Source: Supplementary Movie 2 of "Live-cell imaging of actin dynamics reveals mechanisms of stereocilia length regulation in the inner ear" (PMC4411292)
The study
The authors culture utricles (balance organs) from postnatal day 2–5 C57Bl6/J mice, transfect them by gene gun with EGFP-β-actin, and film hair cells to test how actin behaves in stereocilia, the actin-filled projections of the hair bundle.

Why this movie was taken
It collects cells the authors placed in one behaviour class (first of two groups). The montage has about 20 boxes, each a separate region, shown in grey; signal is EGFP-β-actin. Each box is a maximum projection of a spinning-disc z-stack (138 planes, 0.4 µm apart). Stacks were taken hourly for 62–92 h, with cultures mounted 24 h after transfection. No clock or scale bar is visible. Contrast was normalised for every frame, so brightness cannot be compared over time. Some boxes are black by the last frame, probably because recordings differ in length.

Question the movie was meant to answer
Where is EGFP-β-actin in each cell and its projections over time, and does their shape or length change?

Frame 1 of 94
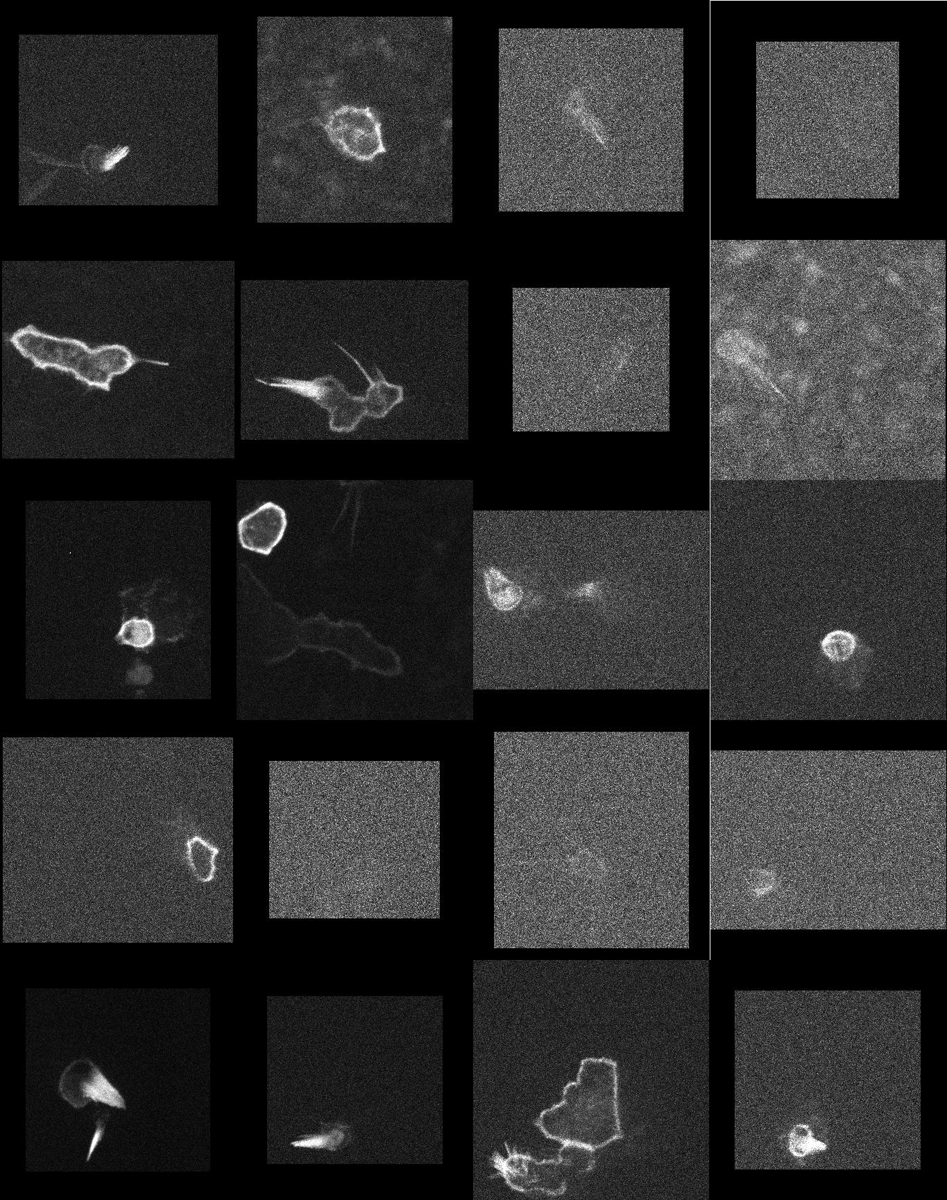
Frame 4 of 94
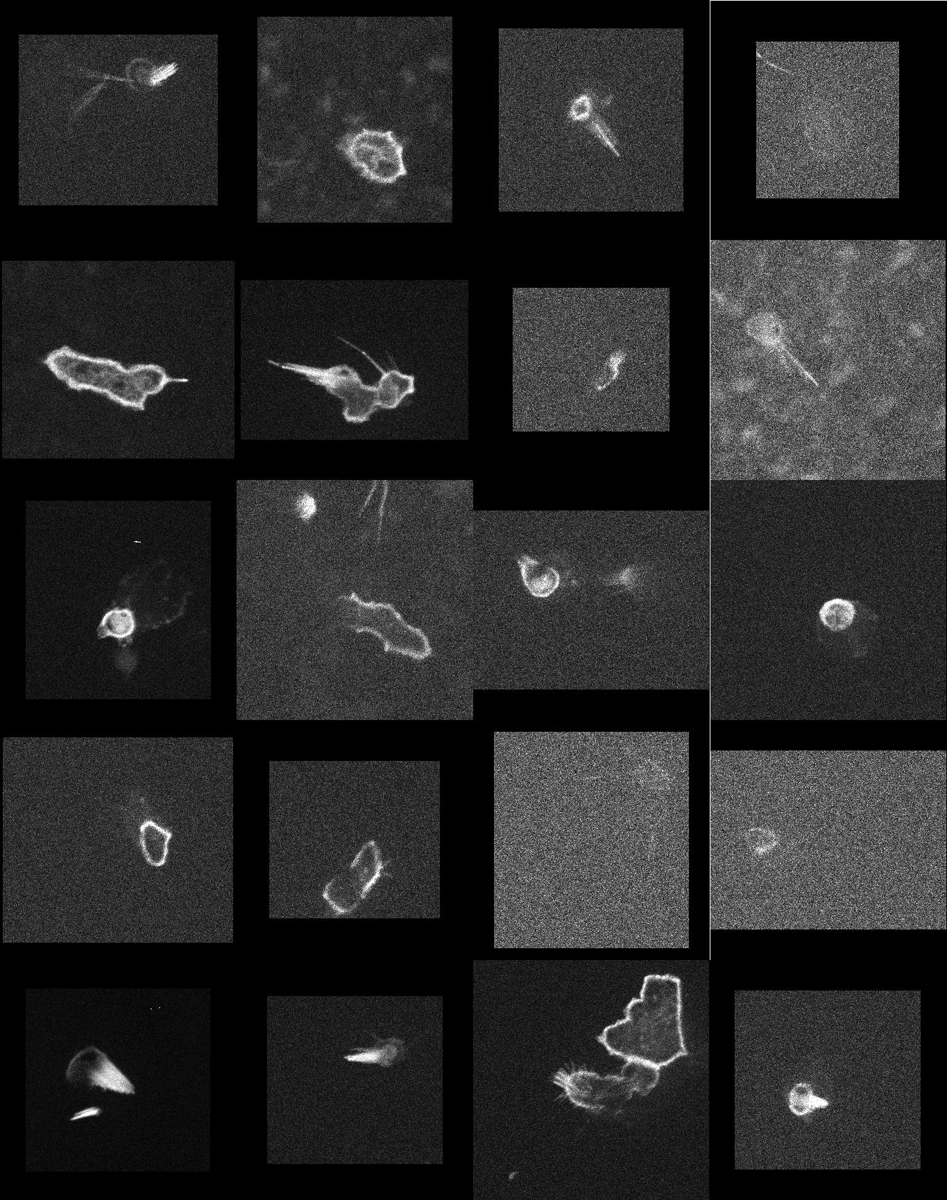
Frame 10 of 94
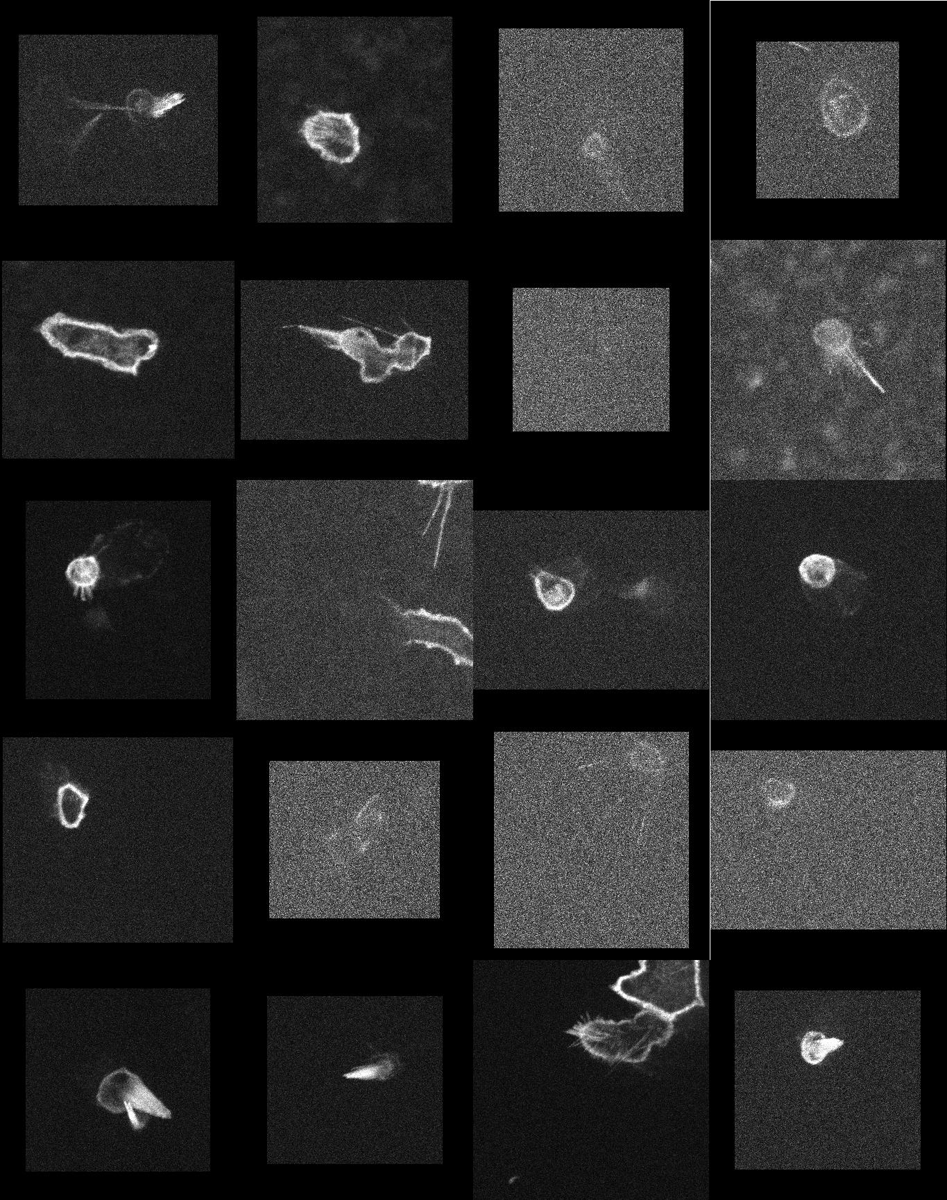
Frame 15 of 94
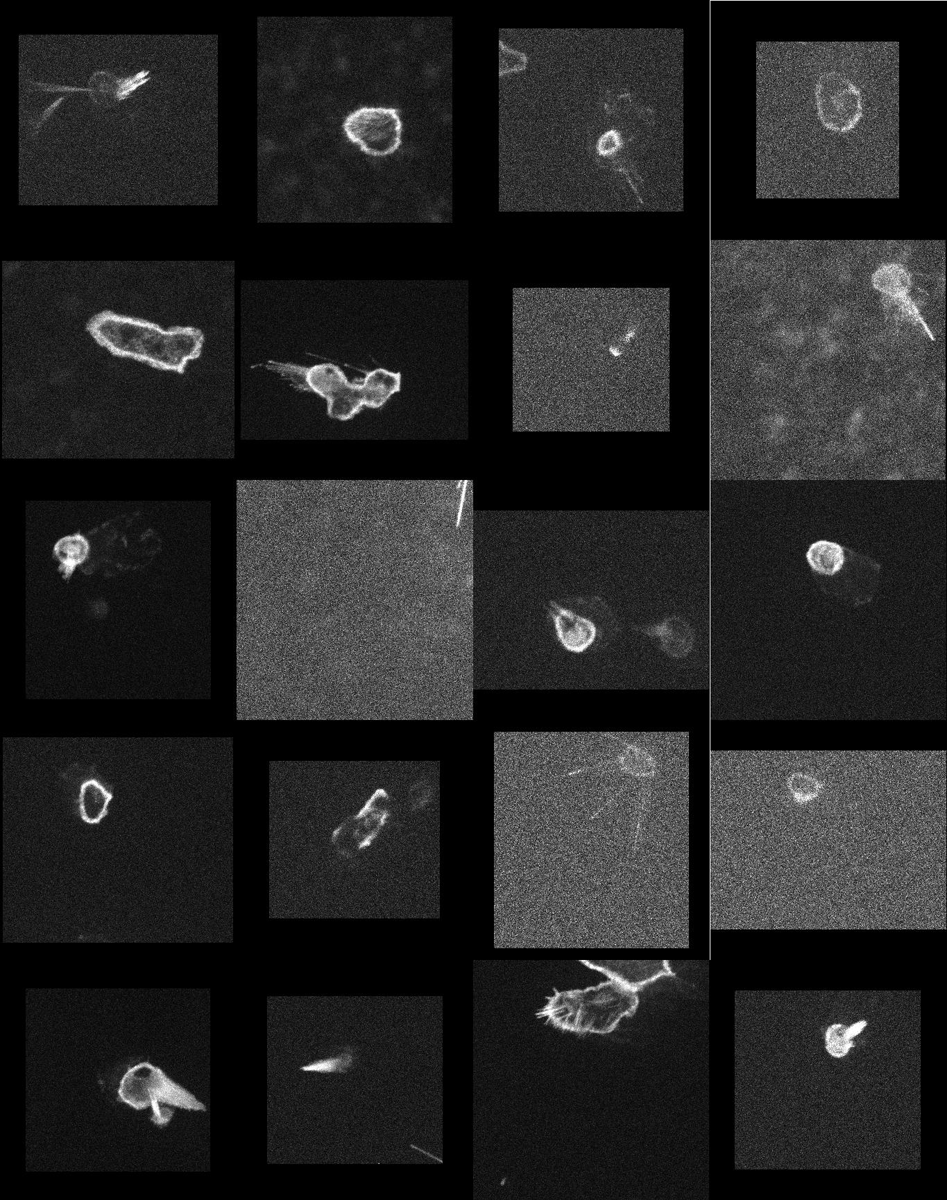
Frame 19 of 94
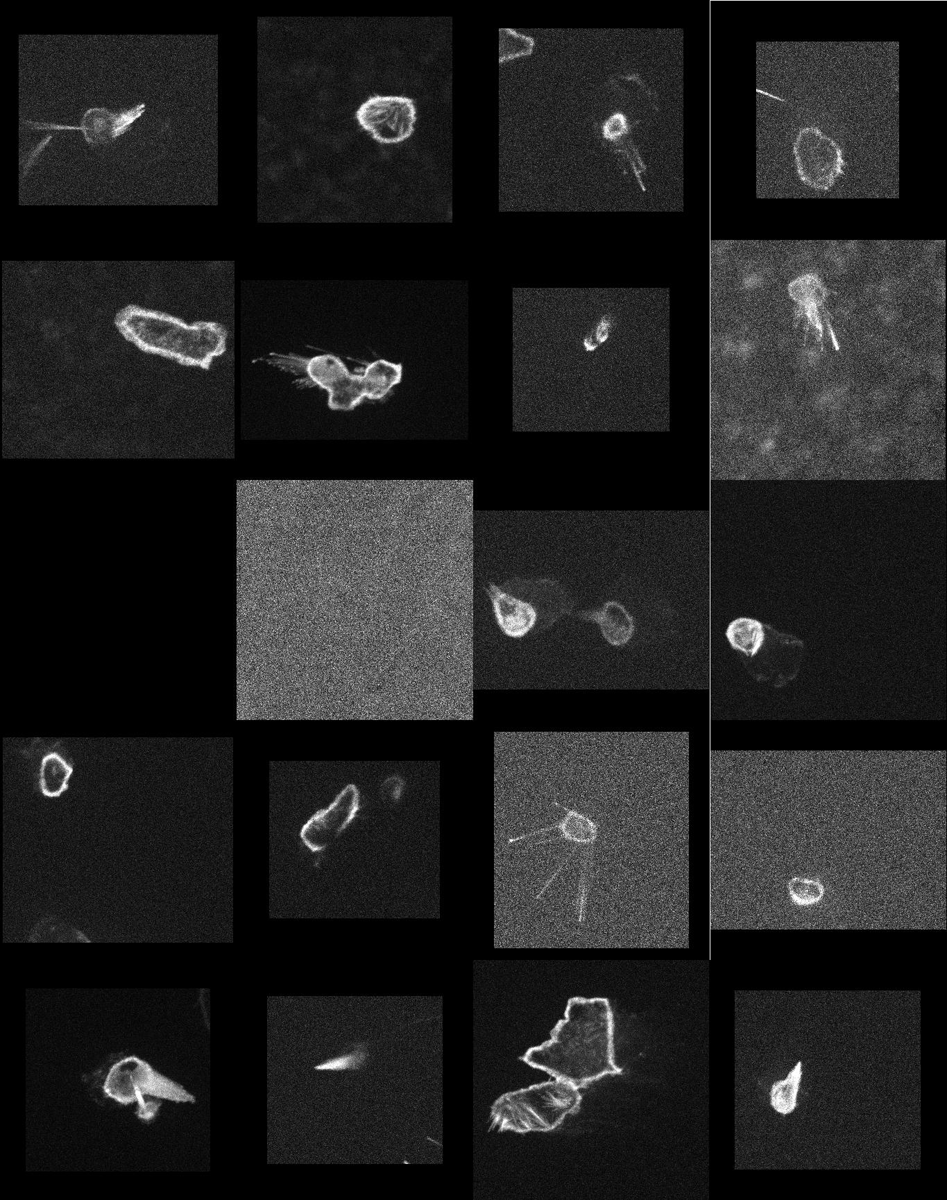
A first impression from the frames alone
Several projections are brighter toward their far ends than near the cell. The long process in frames 21-24 has a faint, broader stretch near the cell and a strong outer part. The bundle crossed by a neighbour's strands shows a distinctly strong end in frames 36-63. The tapered bundle is comet-like until about frame 22. The fan-like cell has strong prongs separated from a faint body around frames 18-24, and at least one slender process has a strong tip from about frame 34. Comparing positions within one frame is not affected by the per-frame normalisation. If new actin is added at barbed-end tips, a strong outer segment could be the length built after transfection, and the faint part an older, mostly unlabelled core. Overlapping strands, tilt or the base lying outside the imaged depth could produce the same gradient.

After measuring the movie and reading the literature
Brighter actin toward tips of hair-cell projections
In clear cases in two of five named hair cells, and for a few hours in a third, projections carry more labelled actin in their outer part; this fits the tip-only actin addition the paper already reports, but this movie alone cannot prove it.

Stereocilia are thought to grow by adding actin at the far end. If labelled actin arrives after a projection exists, its old part should be dim and its new outer part bright. The first reader saw outward brightening in five cells and proposed this history.

Tests that would settle it cannot be run here: there is no total-actin stain and no depth information, only projections. The one runnable test, whether the dim-to-bright boundary stays put while the tip advances, was usable in 1 of 3 processes and is inconclusive. In process C the step moves from about 35-41 px (frames 20-24) to 43-46 px (frames 50-62) while the tip moves from about 72-73 to 84-88 px, a nearly constant fraction that tilt alone could give. From frame 28 the step is flat as the tip gains about 12 px, which favours growth. It does not move toward the base, as treadmilling would require.

The brightness pattern itself is clear in 2 of 5 cells. In the slender-process cell, 3 of 3 processes are 1.6-4.3 times brighter outside than inside, and in the fan-like cell one isolated prong is 2.2-3.6 times brighter in frames 18-30. In the swinging process it is 1.6-1.8 for four frames and fades with foreshortening. The crossed bundle is even at first; an end block appears later beside an equally bright shorter row. The tapered bundle is unresolved.

The measure does not force the result: five of six shafts in Movie 3 give 0.39-1.15 and one gives 1.3-2.1, while three of three Movie 1 shafts give 1.7-3.5 at frame 40.

The source paper already holds the finding. It describes tip localisation and elongation, shows bright outer segments in Fig. 1, plots line scans in Fig. 2, compares with phalloidin in Fig. 4, and shows in Fig. 5, in 3D and by photoconversion, a fixed boundary with an advancing tip. These largely answer the checks the first reader asked for. Cochlear work reports tip-first incorporation followed by the shaft periphery.

So the best reading, about 75 % for the two clear cells, is ordinary tip enrichment over a weakly labelled core, resting mainly on the paper's other experiments. What remains is that some cells in a class described as evenly labelled are not; this may only be how they were sorted. The age of the dim part and true growth are untested in this movie.

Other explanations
1) Tilt, foreshortening and overlap. For: step and tip in C scale together over the full range; neighbours overlap C in early frames; the swinging process loses contrast as it foreshortens; the crossed bundle's rows separate as projected length rises from 31 to 49 px. Against: uniform tilt cannot create a gradient on a straight shaft, and A hardly lengthens (45.5 to 47 px) while B goes 59.5 to 77.5. As cause of the apparent elongation in C about 35 %; as cause of the gradient itself about 10 % in the slender-process cell, 40-50 % in the other three. 2) Thicker outer part or more filaments there: not excluded without a total-actin stain, about 15 %. 3) Base outside the imaged depth: the rim is in view and stacks span 138 x 0.4 um; under 5 %. 4) Display scaling: acts on whole frames, cannot create a within-frame gradient; under 3 %. 5) Treadmilling: predicts a boundary moving to the base; not seen in the 1 usable process; about 5 %. 6) Unpolymerised actin: mutants fill shafts without tip enrichment in 124 of 130 cells, so it can explain the faint shaft, not the bright end.

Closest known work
PMC4411292 (source, opened): nearest result; same marker and tissue, reports and plots tip localisation and elongation from tips over a stable core. It differs only in discussing this under another cell class. PMC12215623 (opened, passages): in mouse inner hair cells EGFP-actin enters tips first, then the shaft periphery around a stable core; different organ, about widening. PMC4523390: tried, not in the open collection. PMC8793668: seen only as a reference, not opened. Left as new: only that some cells placed in the stereociliogenesis montage are not evenly labelled.

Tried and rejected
Against the reading: whole-bundle ratios near 1 or below in the crossed bundle; width-integrated 0.6-0.8 for the fan prong at frames 10-16; contrast loss in the swinging process; step in C scaling with length over the full range, no usable step in A or B; five of six Movie 3 shafts not brighter outward; two Movie 1 shafts near 1.1 at frame 2. An earlier version of this report started the C series at frame 24 and called it decisive; with frames 20 and 22 included it is not, and that claim is dropped. The 60 % threshold boundary was noisy and was replaced by sigmoid fits. No brightness comparison between frames was used. Movie 2 box row 5, column 3 resembles Movie 3 box row 2, column 2 by eye; not tested.

